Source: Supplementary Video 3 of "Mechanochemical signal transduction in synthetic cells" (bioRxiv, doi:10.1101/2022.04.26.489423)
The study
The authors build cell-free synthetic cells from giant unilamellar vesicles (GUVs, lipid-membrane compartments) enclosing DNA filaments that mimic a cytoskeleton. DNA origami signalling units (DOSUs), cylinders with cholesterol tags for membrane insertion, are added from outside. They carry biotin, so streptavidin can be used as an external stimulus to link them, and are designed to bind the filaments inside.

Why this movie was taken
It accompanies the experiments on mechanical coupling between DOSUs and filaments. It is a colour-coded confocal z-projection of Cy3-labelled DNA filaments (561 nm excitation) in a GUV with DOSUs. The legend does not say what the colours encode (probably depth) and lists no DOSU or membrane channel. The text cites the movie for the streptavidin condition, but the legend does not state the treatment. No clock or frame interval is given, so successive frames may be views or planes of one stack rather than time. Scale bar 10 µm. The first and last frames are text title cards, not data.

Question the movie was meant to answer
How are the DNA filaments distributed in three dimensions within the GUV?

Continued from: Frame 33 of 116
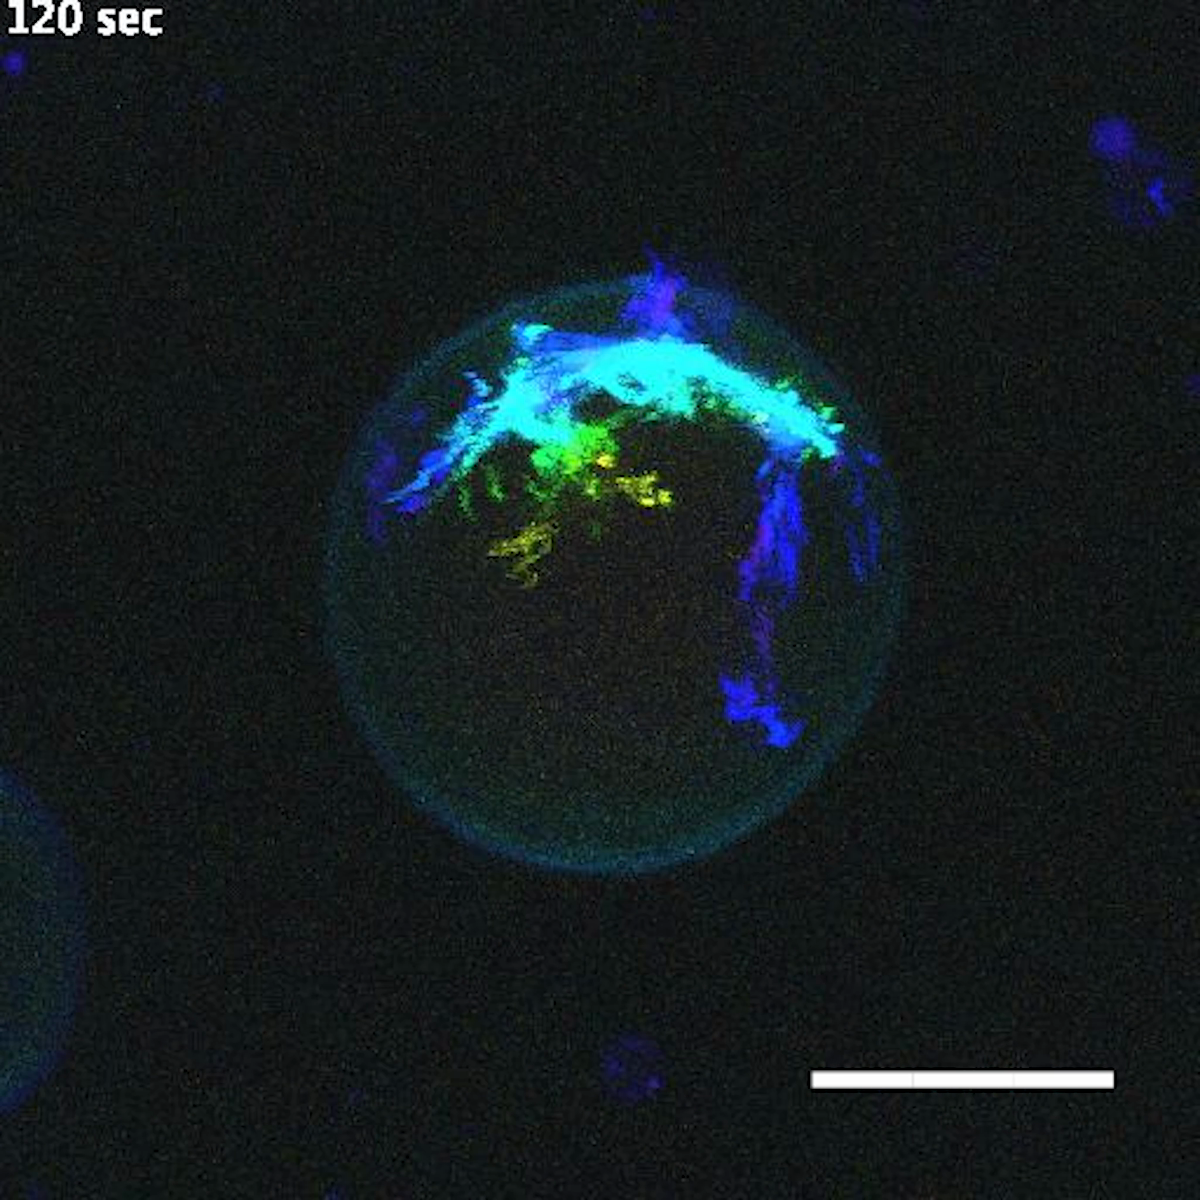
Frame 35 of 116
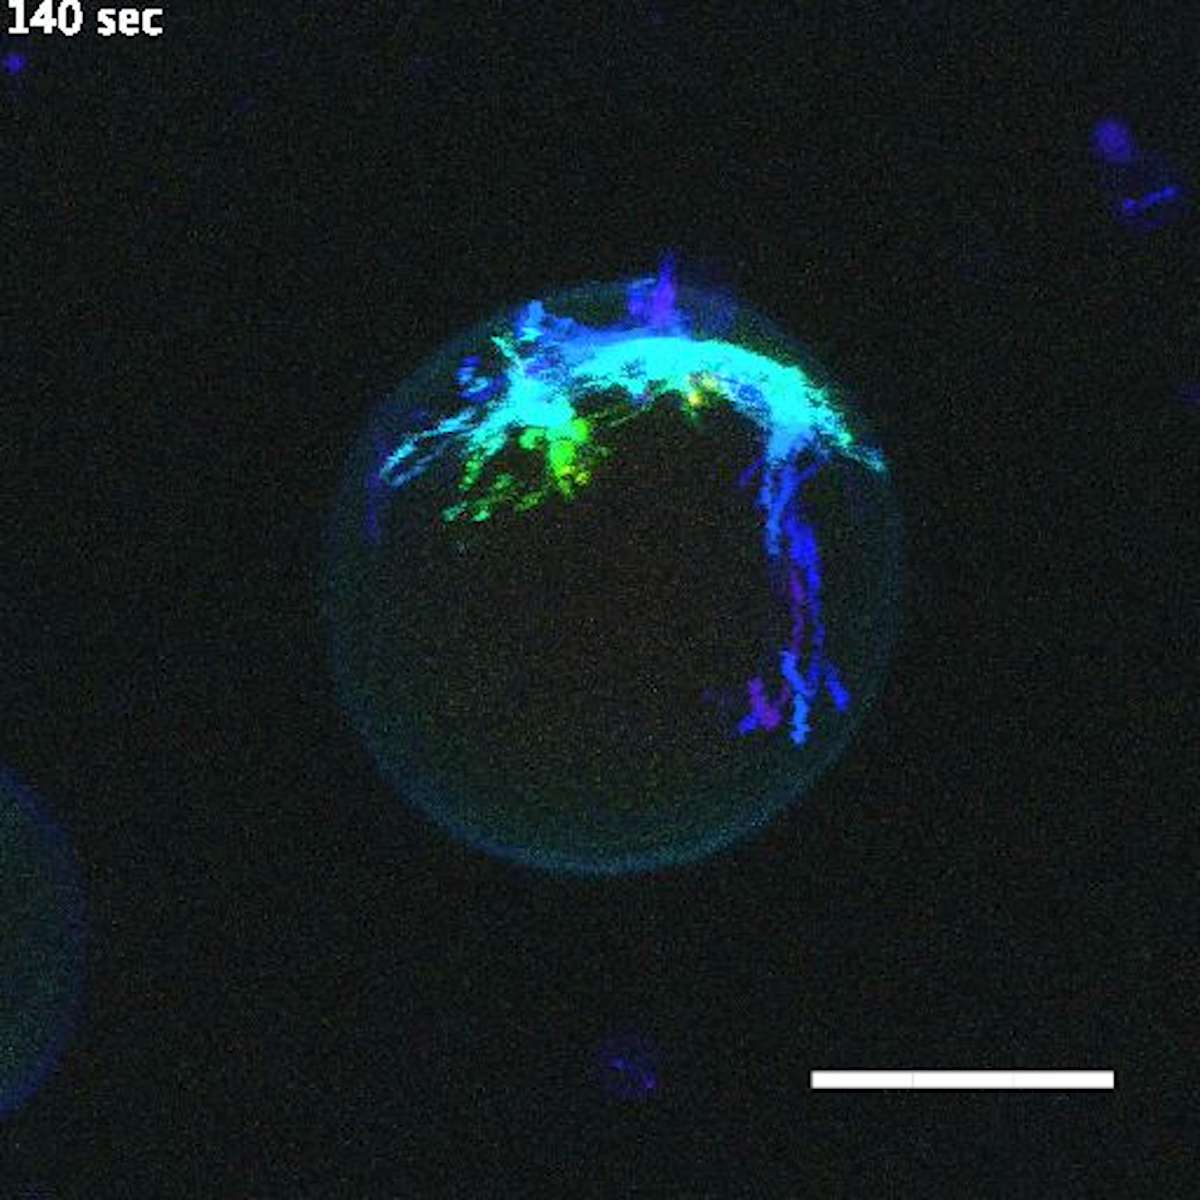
The filament bundles fray and swing back, consistent with reversible thermal motion in a network whose strands are only loosely joined. The tuft again extends a branched arm toward the membrane, and the two patches that looked detached are gone from their former positions. They have probably swung back to the tuft's depth, supporting the earlier view that they were never severed, though drift out of the scanned depth is possible. A small spot under the middle of the mat has a similar depth code, but a like spot lay there at 100 s, before the patches appeared, so it is probably a separate strand on the mat's underside.

The mat's outer arm splits into two thin strands, so that thick arm was probably several bundles lying together. The long cables likewise separate into parallel strands ending in three prongs at different depth codes, as their foot shifts about 1 µm toward the membrane. The mat's cable-side end extends 1–1.5 µm to meet the vesicle outline, but contact in projection does not prove anchoring. The leaning spike straightens over the same base, and the asymmetry persists.

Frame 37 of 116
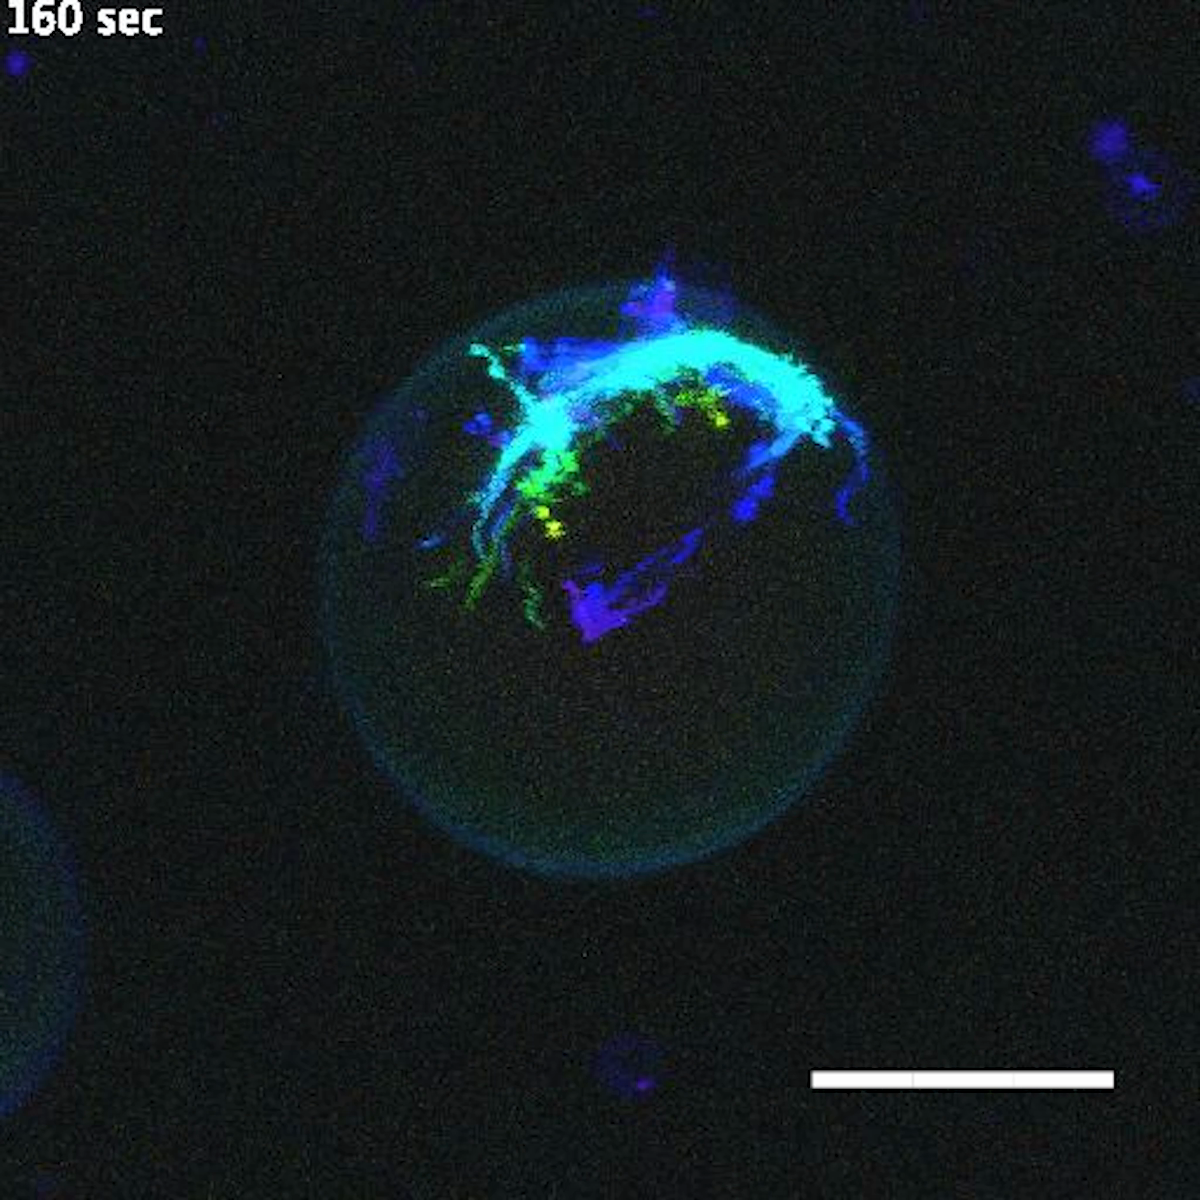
The long cables make their largest swing so far, showing that their far end is not held to one patch of membrane. Their foot travels about 7 µm in 20 seconds, from beside the membrane to near the vesicle's centre in projection, while the mat at their base acts like a hinge. The foot's depth code becomes more uniform and shifts toward one end of the scale, so it may have slid along the upper or lower wall rather than crossed the open lumen. Gaps along the cables probably reflect motion during scanning.

One thin, bent strand stays near the membrane at the mat's cable-side end, so the cables' strands may not all move together.

The mat's opposite arm also sweeps inward by several micrometres. The mat's middle shifts by less than half a micrometre, which argues against rotation of the whole network. Thermal motion remains plausible, though fluid flow inside could contribute. The filaments stay attached to one side, but their free ends now lie closer to the vesicle's centre in projection.

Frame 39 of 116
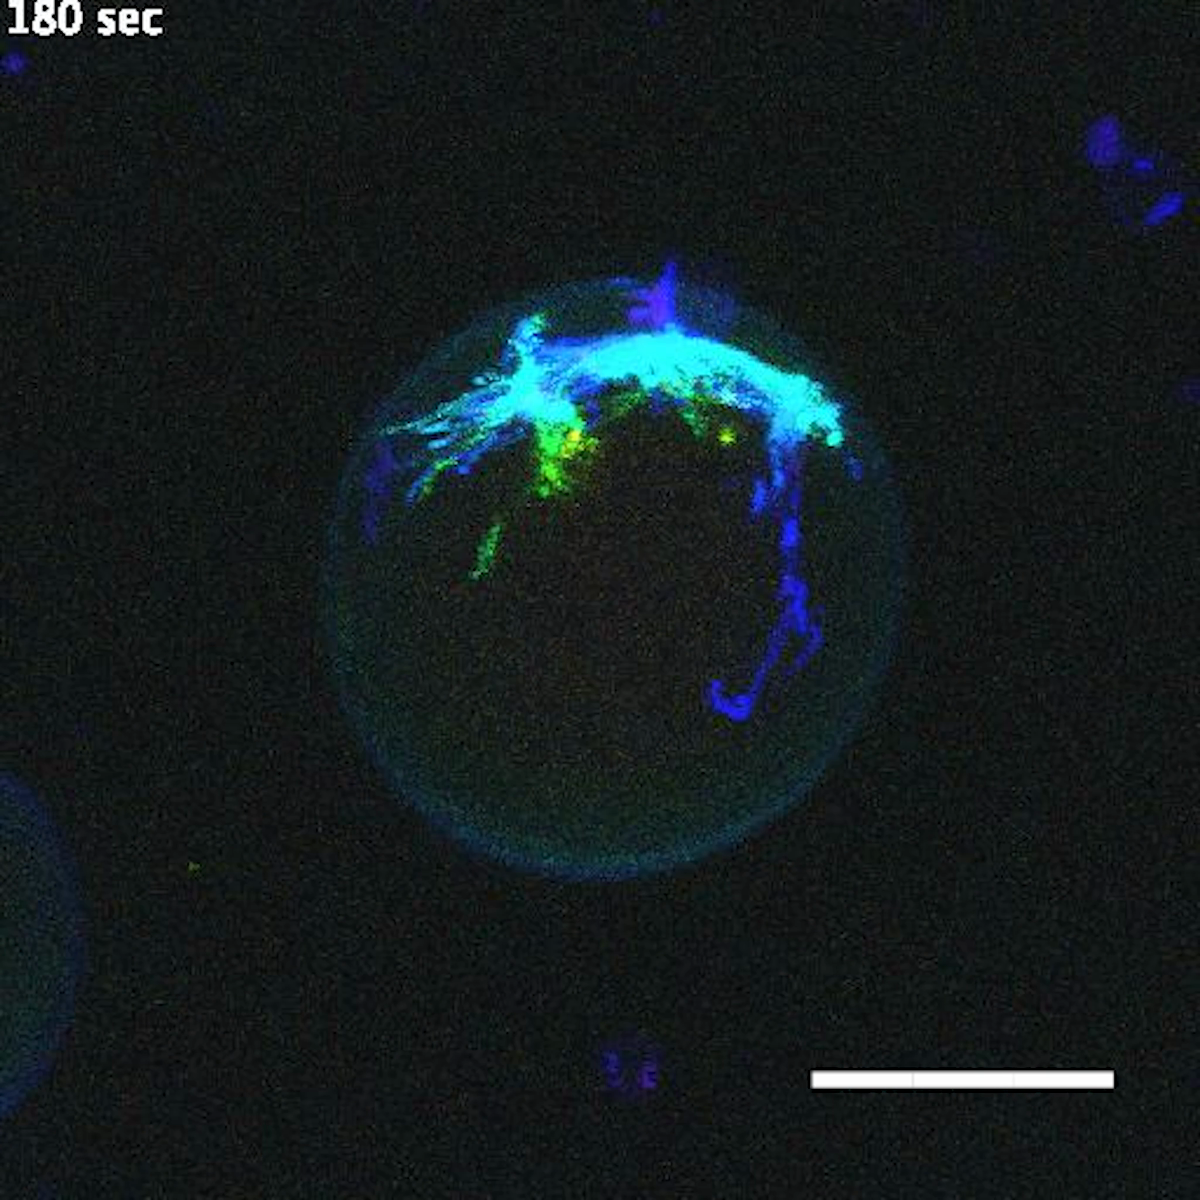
The network springs back open here, so its last large inward sweep was a reversible swing rather than the start of gathering. The cables' foot travels about 5 µm from the vesicle's centre back toward the cable side and curls into a hook, while its depth code returns closer to that of the rest of the cable. The opposite arm also swings outward by several micrometres, splaying into near-parallel strands that reach the membrane.

These two ends moved inward together and now move apart, which a simple whole-network drift or rotation would not produce. The mat also flattens slightly, so its bending may carry both ends, though independent thermal swings remain possible. Signal inside a small neighbouring vesicle rearranges too, as expected if thermal motion is general.

The bent strand near the membrane is reduced to a spot, so it has probably swung back or rejoined its neighbours. The isolated streak below the tuft probably reflects motion during scanning. The mat keeps its side, preserving the asymmetry.

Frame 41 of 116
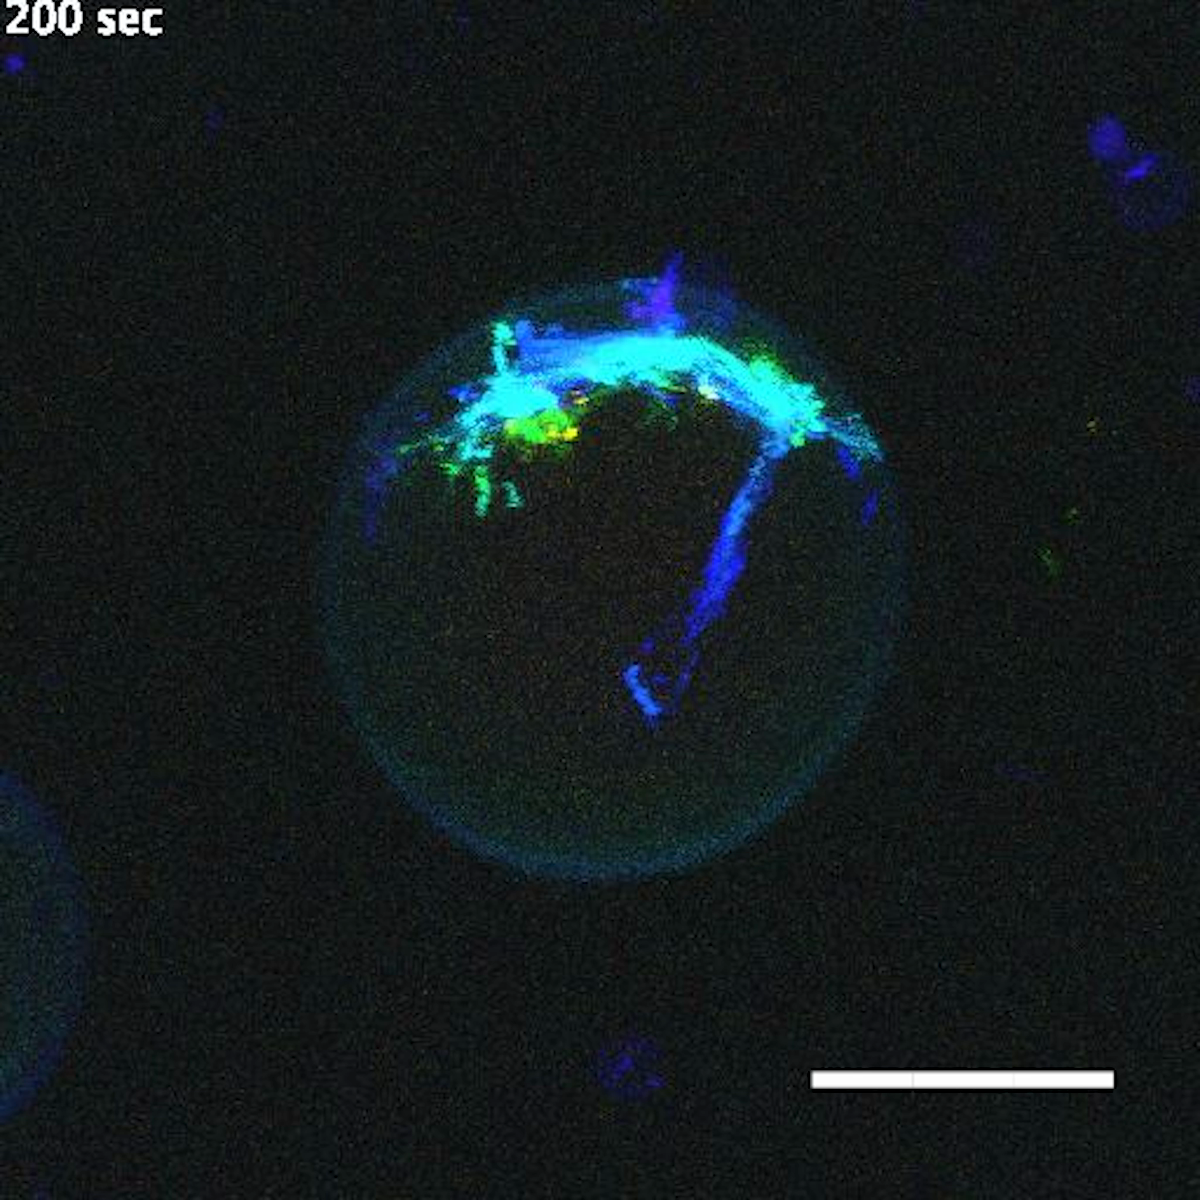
The cables swing inward again and straighten, as expected of stiff bundles pivoting on the mat without a fixed far end. Their foot moves about 3 µm toward the vesicle's centre in projection, while the kinked, split strands align into one nearly straight column. The middle of this column departs furthest from the mat's depth code and the foot comes part of the way back, although both lie about 4 µm from the vesicle's centre in projection. Points at equal distance along one wall would share a code, so the cable probably does not follow the wall along its whole length, and its foot may have lifted into the lumen.

The opposite arm loses most of its long parallel strands and now points short branches into the lumen, while the tuft flattens against the mat. Both ends have thus moved inward together again, modestly supporting the idea that bending of the mat couples them. However, thin strands at the mat's cable-side end extend toward the membrane, so its parts do not all follow one motion.

Filaments in the small neighbouring vesicle also reorient, which keeps thermal motion plausible. The mat stays put, so the asymmetry persists.

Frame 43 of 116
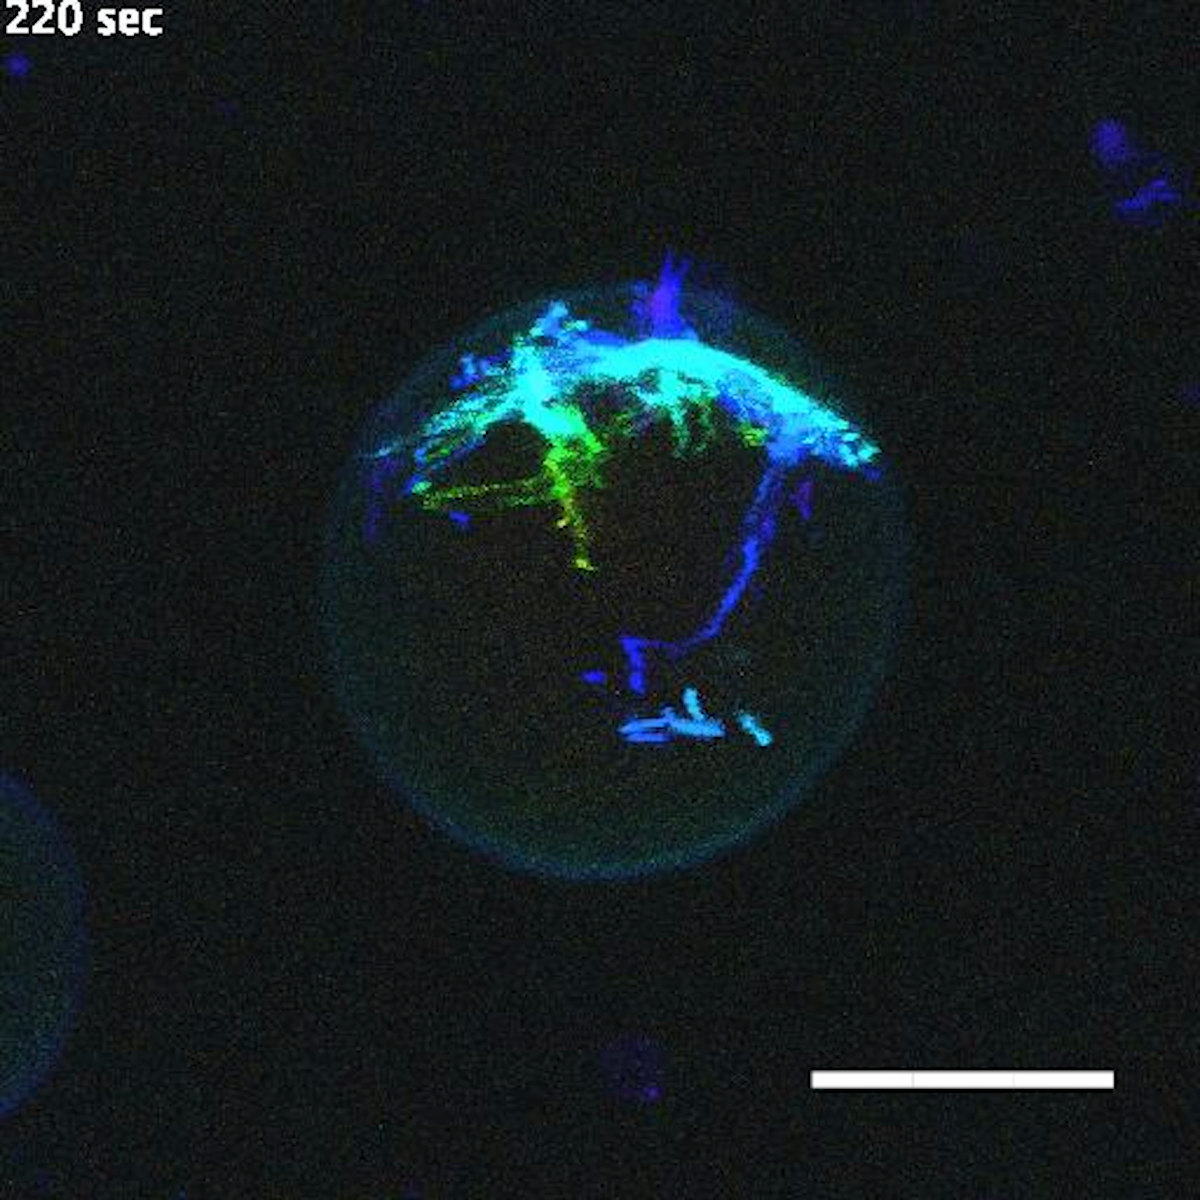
The network's two ends move differently here, weakening the idea that bending of the mat couples them. The opposite arm fans outward again into near-parallel strands reaching the membrane, while the cables' foot stays well inside the vesicle. Independent thermal swings of loosely joined bundles now seem likelier.

The cable column thins, curves and ends in a sharp kink, with several separate pieces beyond it. A stiff bundle should not fold so tightly, so the kink may be a joint between bundles or a distortion from movement during scanning. The pieces share a depth code unlike the nearby cable's, so the moving tip was probably caught at another level; breakage cannot yet be excluded.

The flattened tuft extends a branch about 5 µm into the lumen, with two thin strands reaching sideways, so its compaction was also reversible. The mat's cable-side end thickens and extends toward the membrane, but the mat's middle stays put, preserving the asymmetry.

